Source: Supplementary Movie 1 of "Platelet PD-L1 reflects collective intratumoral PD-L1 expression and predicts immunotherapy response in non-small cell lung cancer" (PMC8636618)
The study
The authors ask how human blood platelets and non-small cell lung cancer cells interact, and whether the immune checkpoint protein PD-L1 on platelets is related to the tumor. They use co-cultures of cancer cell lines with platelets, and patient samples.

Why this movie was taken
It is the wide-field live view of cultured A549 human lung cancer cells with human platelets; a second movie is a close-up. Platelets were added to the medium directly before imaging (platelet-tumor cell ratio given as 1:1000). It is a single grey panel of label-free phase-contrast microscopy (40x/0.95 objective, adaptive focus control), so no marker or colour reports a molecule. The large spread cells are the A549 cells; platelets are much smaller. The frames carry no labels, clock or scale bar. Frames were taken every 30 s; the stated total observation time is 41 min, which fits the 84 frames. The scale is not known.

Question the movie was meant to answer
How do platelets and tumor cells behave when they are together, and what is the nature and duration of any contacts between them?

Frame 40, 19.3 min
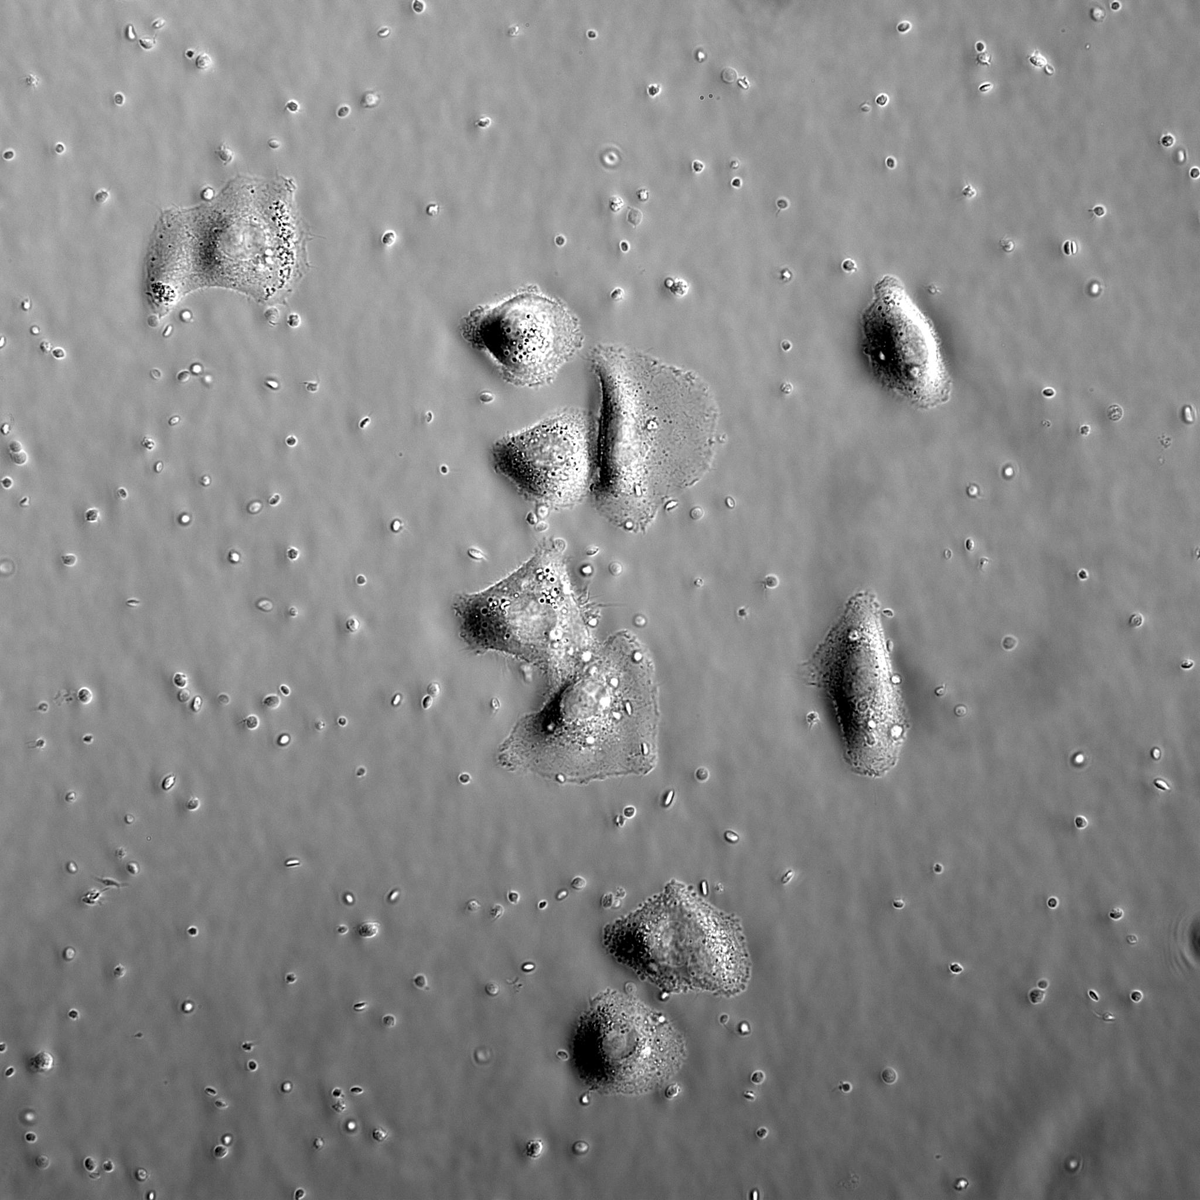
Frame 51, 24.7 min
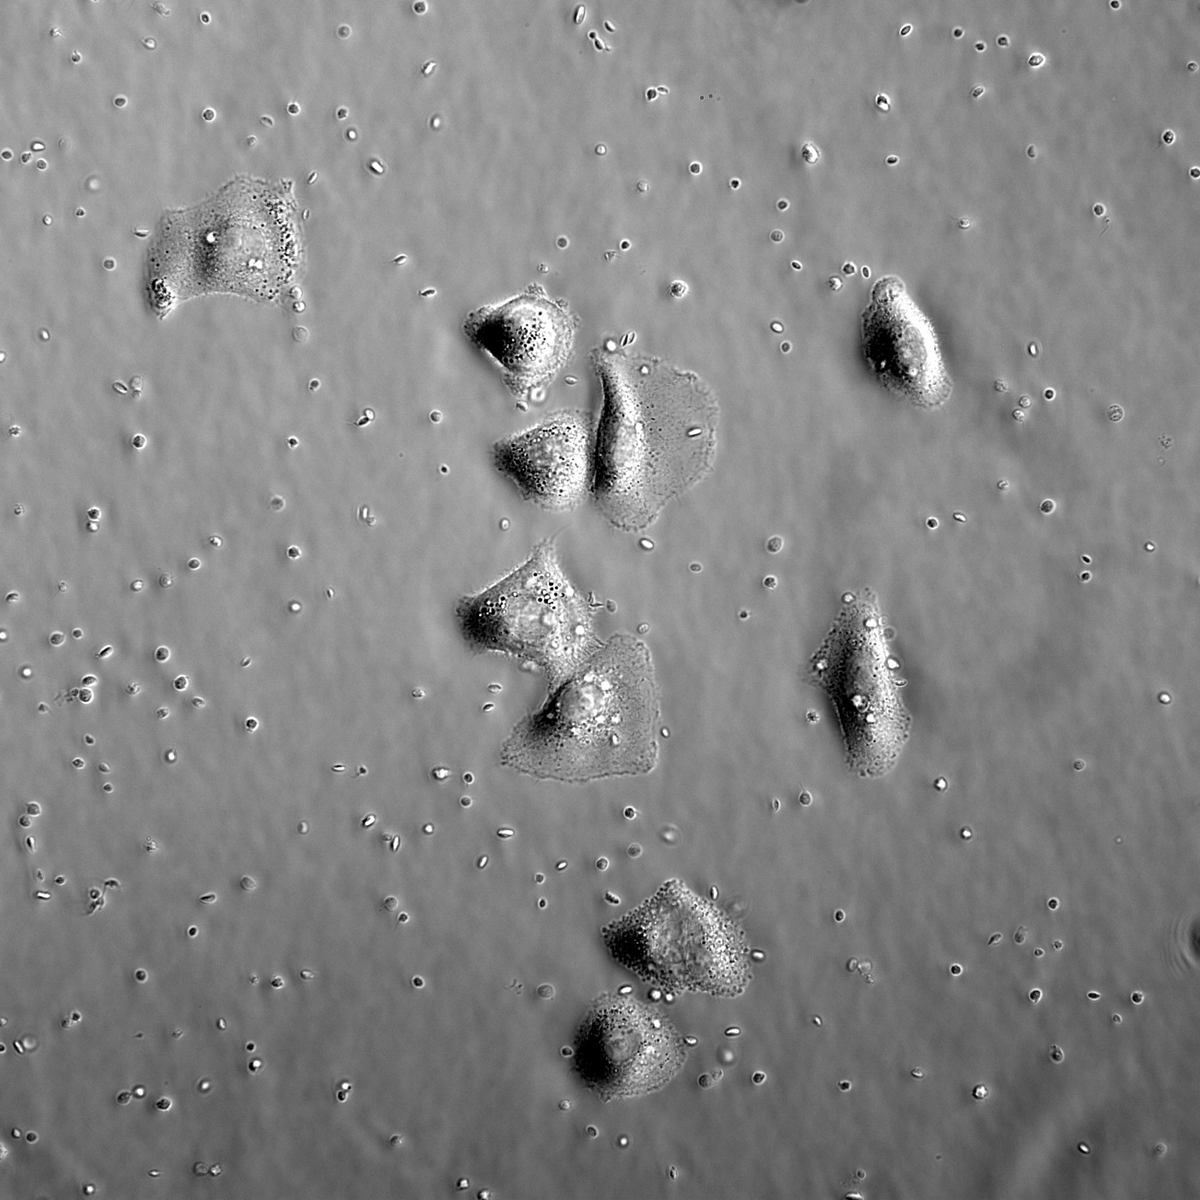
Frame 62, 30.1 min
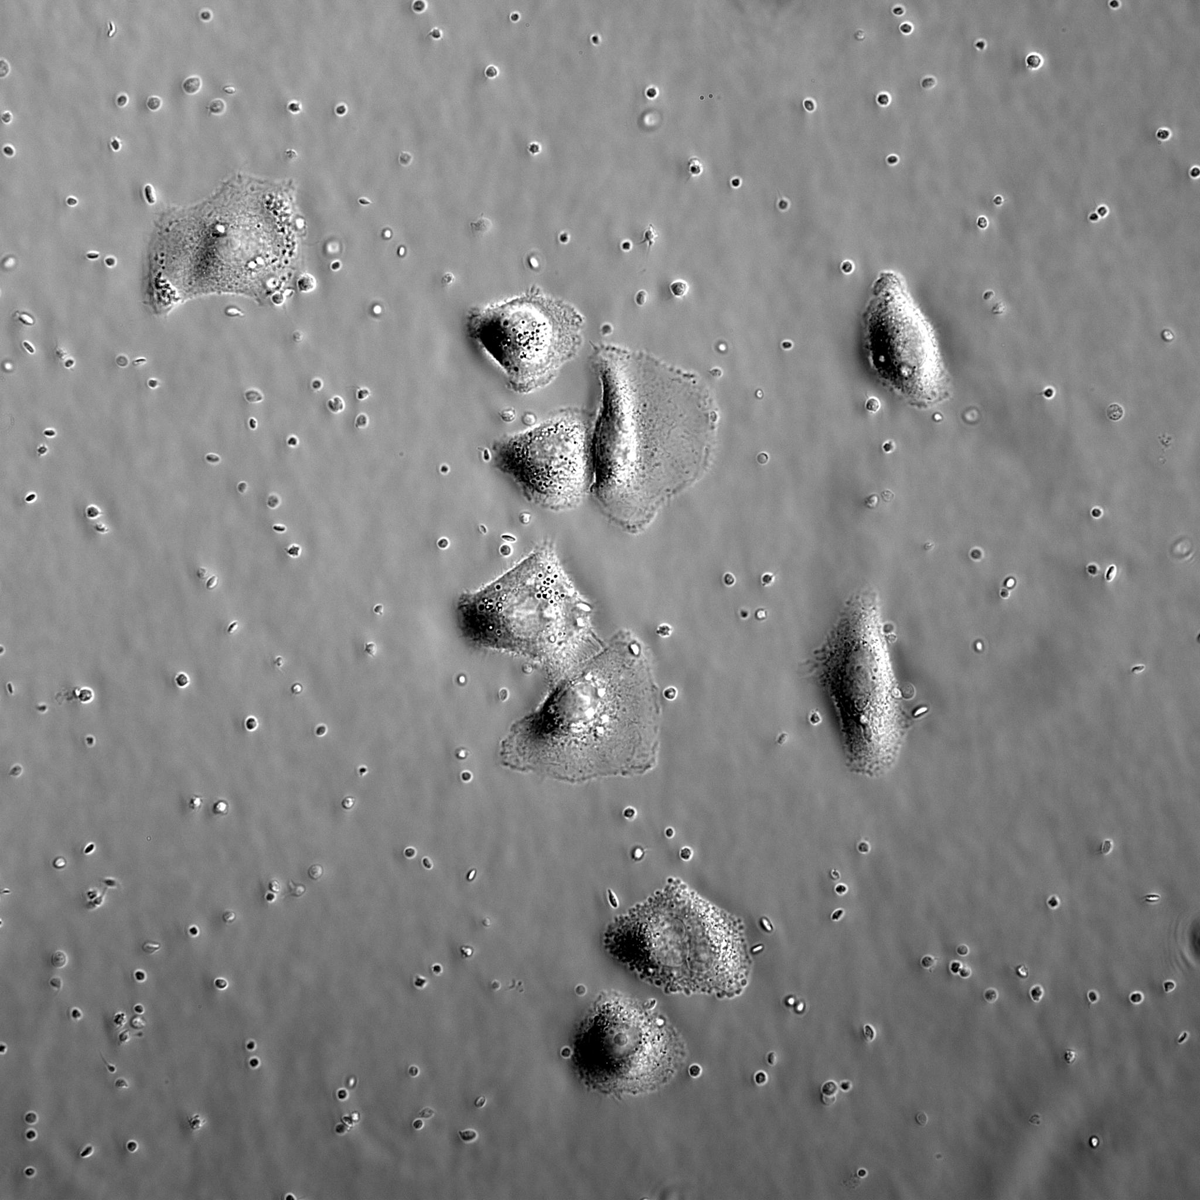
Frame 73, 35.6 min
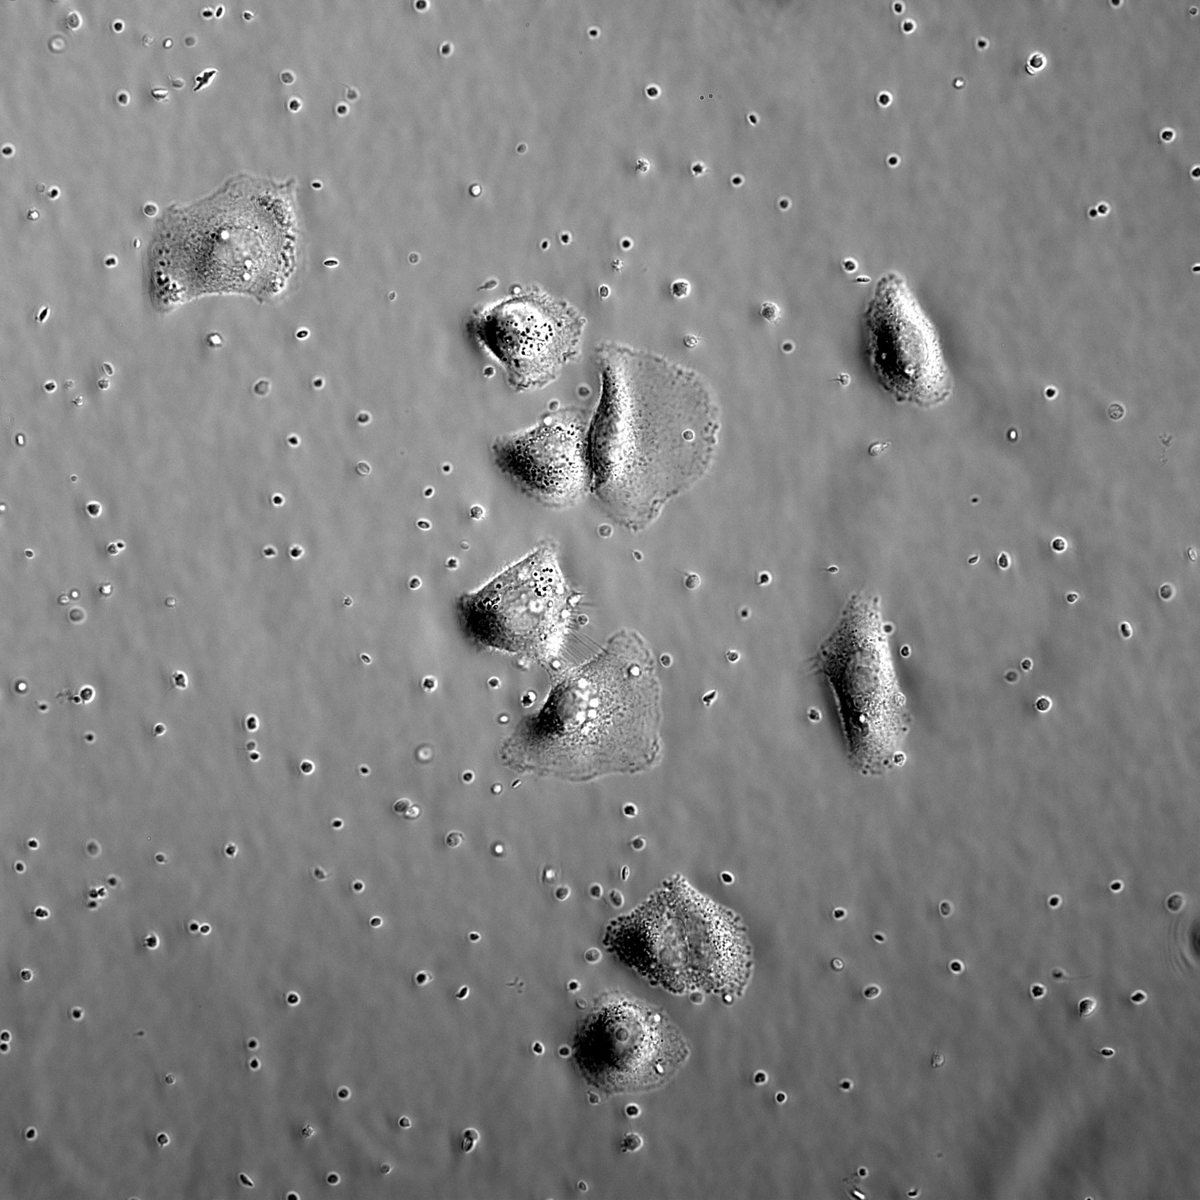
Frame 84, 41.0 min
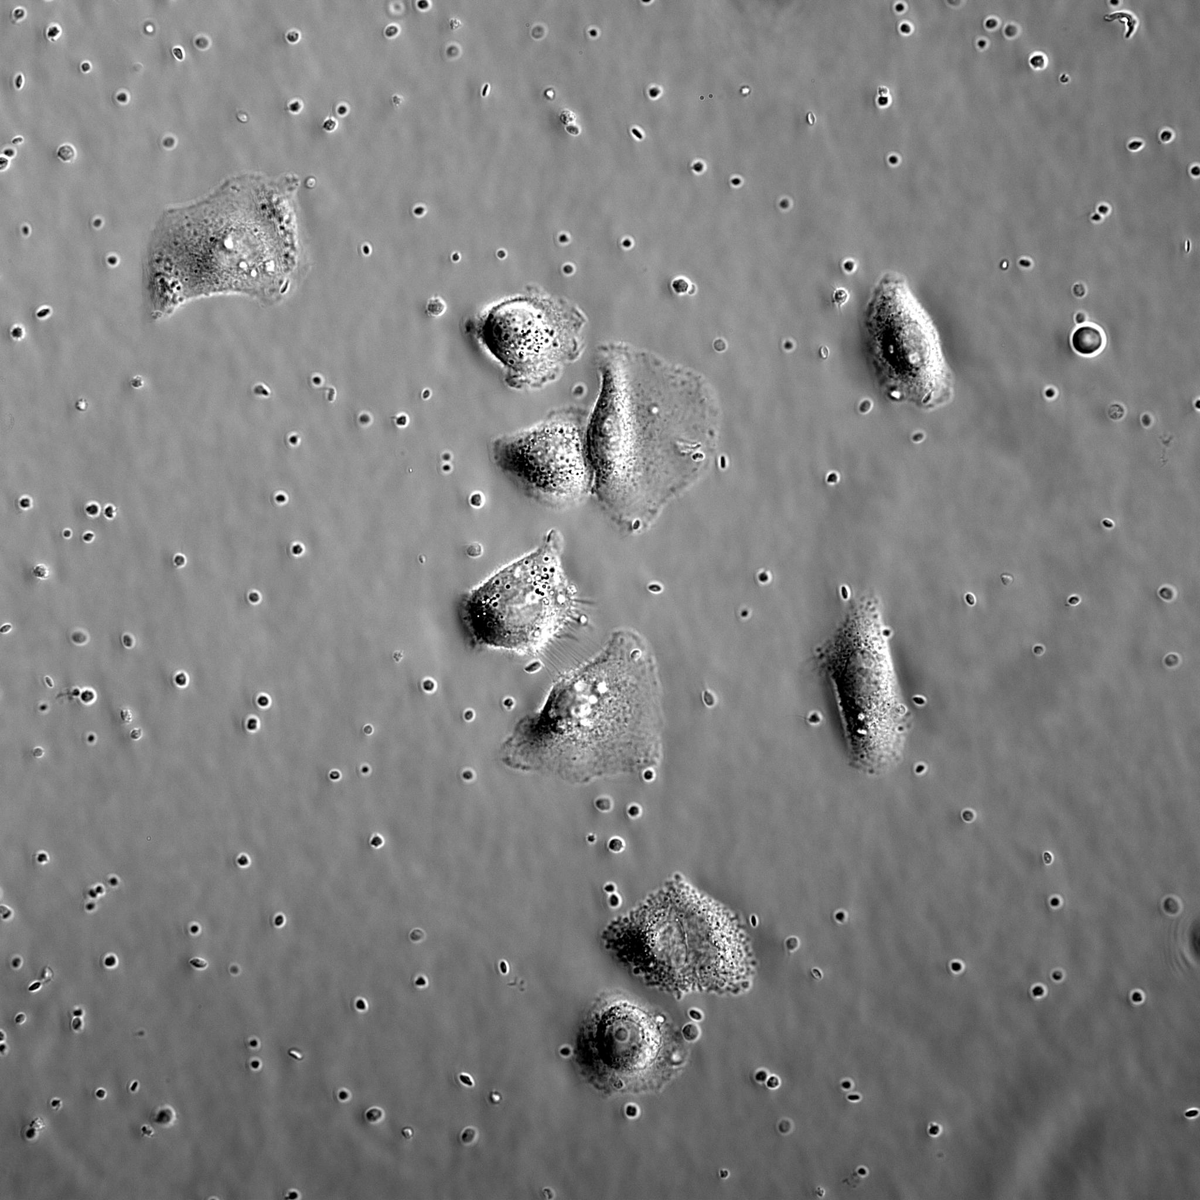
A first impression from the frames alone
Perinuclear bodies become bright and round and pack together instead of dispersing. Seen: bodies that arrived partly as rods later look round and bright, and the cluster tightens beside the nucleus between about 25 and 41 min, while other platelets keep exchanging. Inference: discs may be rounding up, lying flat, being enclosed in phagosome-like compartments, or being collected at a cell centre such as the centrosome region. Steady packing suggests active cell transport continuing after the lamella crossing. Focus and cell thickness also alter brightness.

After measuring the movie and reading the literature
Attached platelets gather over a cancer cell's nucleus
On one spread lung cancer cell, about five platelet-like bodies that had stuck to it drifted inward and packed together over its nucleus; the converging motion of the cell's own texture predicts how tightly they pack but not their whole sideways drift, and they did not measurably brighten or all become round.

The mechanism cannot be tested in this movie: it has no depth, no membrane, actin or lysosome marker and no drug. What follows concerns one cell, the lower of the central pair, and bodies that are most simply platelets.

The reader made three claims: the bodies brighten, become round and pack. Packing holds. All four bodies tracked to the end close from a mean pair distance of 36.8 px (f36-40) to 30.9 (f51-55) and 24.1 (f81-84); a five-body set, one member joined by me across a gap, goes from 29.4 to 20.8 px after f56. Drift is too small to explain it. It starts before f51, and the four-body change after f57 is small. The cluster ends over the nucleus.

Brightening is not measurable: peaks are saturated on arrival and contrast is flat or falling. Rounding occurs in 2 of 5 bodies, one of which reverses. Free platelets also change look with time, so orientation, settling and optics suffice.

What gathers them? With bright bodies masked, the cell's texture flows inward over the lamella and slows at the nucleus. Carrying the bodies with that measured flow predicts their packing well: 23.1 px predicted and 24.3 observed for four, 23.7 and 20.9 for five. It also predicts their downward shift. It fails on the leftward shift, 1.3 px predicted against 19.0 observed, and from f38 it overpredicts packing. Convergence is therefore explained without collecting machinery, but the sideways transport is not. Top-surface flow not reported by the texture, cell-body contraction as the cell parts from its neighbour, or transport after uptake could fill the gap. I put surface flow at about 50%, contraction and uptake at about 20% each.

Does it repeat? Of eight other cell regions, only the upper partner, with four retained bodies, shows partial closing (3 of 6 pairs), and it has vesicles of its own; two regions have single pairs with little or modest change; five cannot be tested. The second movie is a crop of the same recording.

The paper draws slow tracks converging on this cluster in Fig. 1i and counts a stable minority in Fig. 1k, but its text stresses release. Supplementary Fig. 3 shows fixed cells without time or depth. The nearest paper I opened has beads riding actin flow toward the nucleus. What is left is a probable new cargo for a known kind of transport, in one cell. A z-stack with a membrane dye, and actin versus microtubule drugs, would decide.

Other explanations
1) Engulfment, then transport toward the nucleus or centrosome region: about 20% (raised because bodies exceed the texture flow leftward). For: retention, end point over the nucleus, ring-like look of body 8 at f66-71. Against: no compartment rim seen on arrival; convergence needs no extra motor. Untested.
2) Cell-body contraction or tilting as the cell parts from its neighbour (retraction fibres lengthen f56-84): about 20%. For: could supply the leftward drift not in the lamella flow. Against: nuclear texture moves only about 0.06-0.21 px/frame, so bodies overtake the nucleus; packing starts before the fibres lengthen.
3) Platelet-platelet adhesion: about 5% as main cause. For: bodies touch in a bar at f80-82, and five-body packing exceeds the flow prediction by about 3 px. Against: closing starts while they are apart.
4) Focus, drift or tracking artefact: about 5% for packing; the likely source of the brightness impression.

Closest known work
Nearest, opened: PMC5299216. Beads on the lamellipodium surface of Swiss 3T3 fibroblasts ride actin retrograde flow toward the nucleus; its introduction says surface objects and actin move at the same velocity and fibronectin particles on beta-1 integrin are carried rearward. Same: inward surface transport. Differs: beads, and actin was tested with drugs. Left as new: platelet-like cargo on one A549 cell gathering over the nucleus, in a converging texture flow.
PMC3484054 (opened): pig liver sinusoidal endothelial cells phagocytose labelled baboon platelets. Same: a non-macrophage cell taking up platelets. Differs: cells, species, labelled proof.
PMC2518865 (abstract only): papillomavirus transport along actin-rich protrusions of HeLa cells.
PMC8636618 (source, opened): tracks plotted, not interpreted.
Searches for whole-platelet uptake or platelet surface transport on cancer cells gave no direct match; this is a limited search.

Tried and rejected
Brightening: rejected as measured. General rounding: rejected, 2 of 5 bodies and one reverses. Full explanation by texture flow: fails for leftward drift, 1.3 px predicted against 19.0; earlier 70% lowered to 50%. Repeat in other cells: only the upper partner converges partly; others flat or untestable. Single-frame tile correlation was noisy, replaced by ensemble correlation. Substrate flow at f68-84 failed (±4 px, cc 0.22) and is unused. The texture on small tiles is median-smoothed in a check and gives slower lamella speeds (-0.3 to -0.6 by column average) than a check. Pixel size not calibrated. Movie 2 as a replicate: rejected.

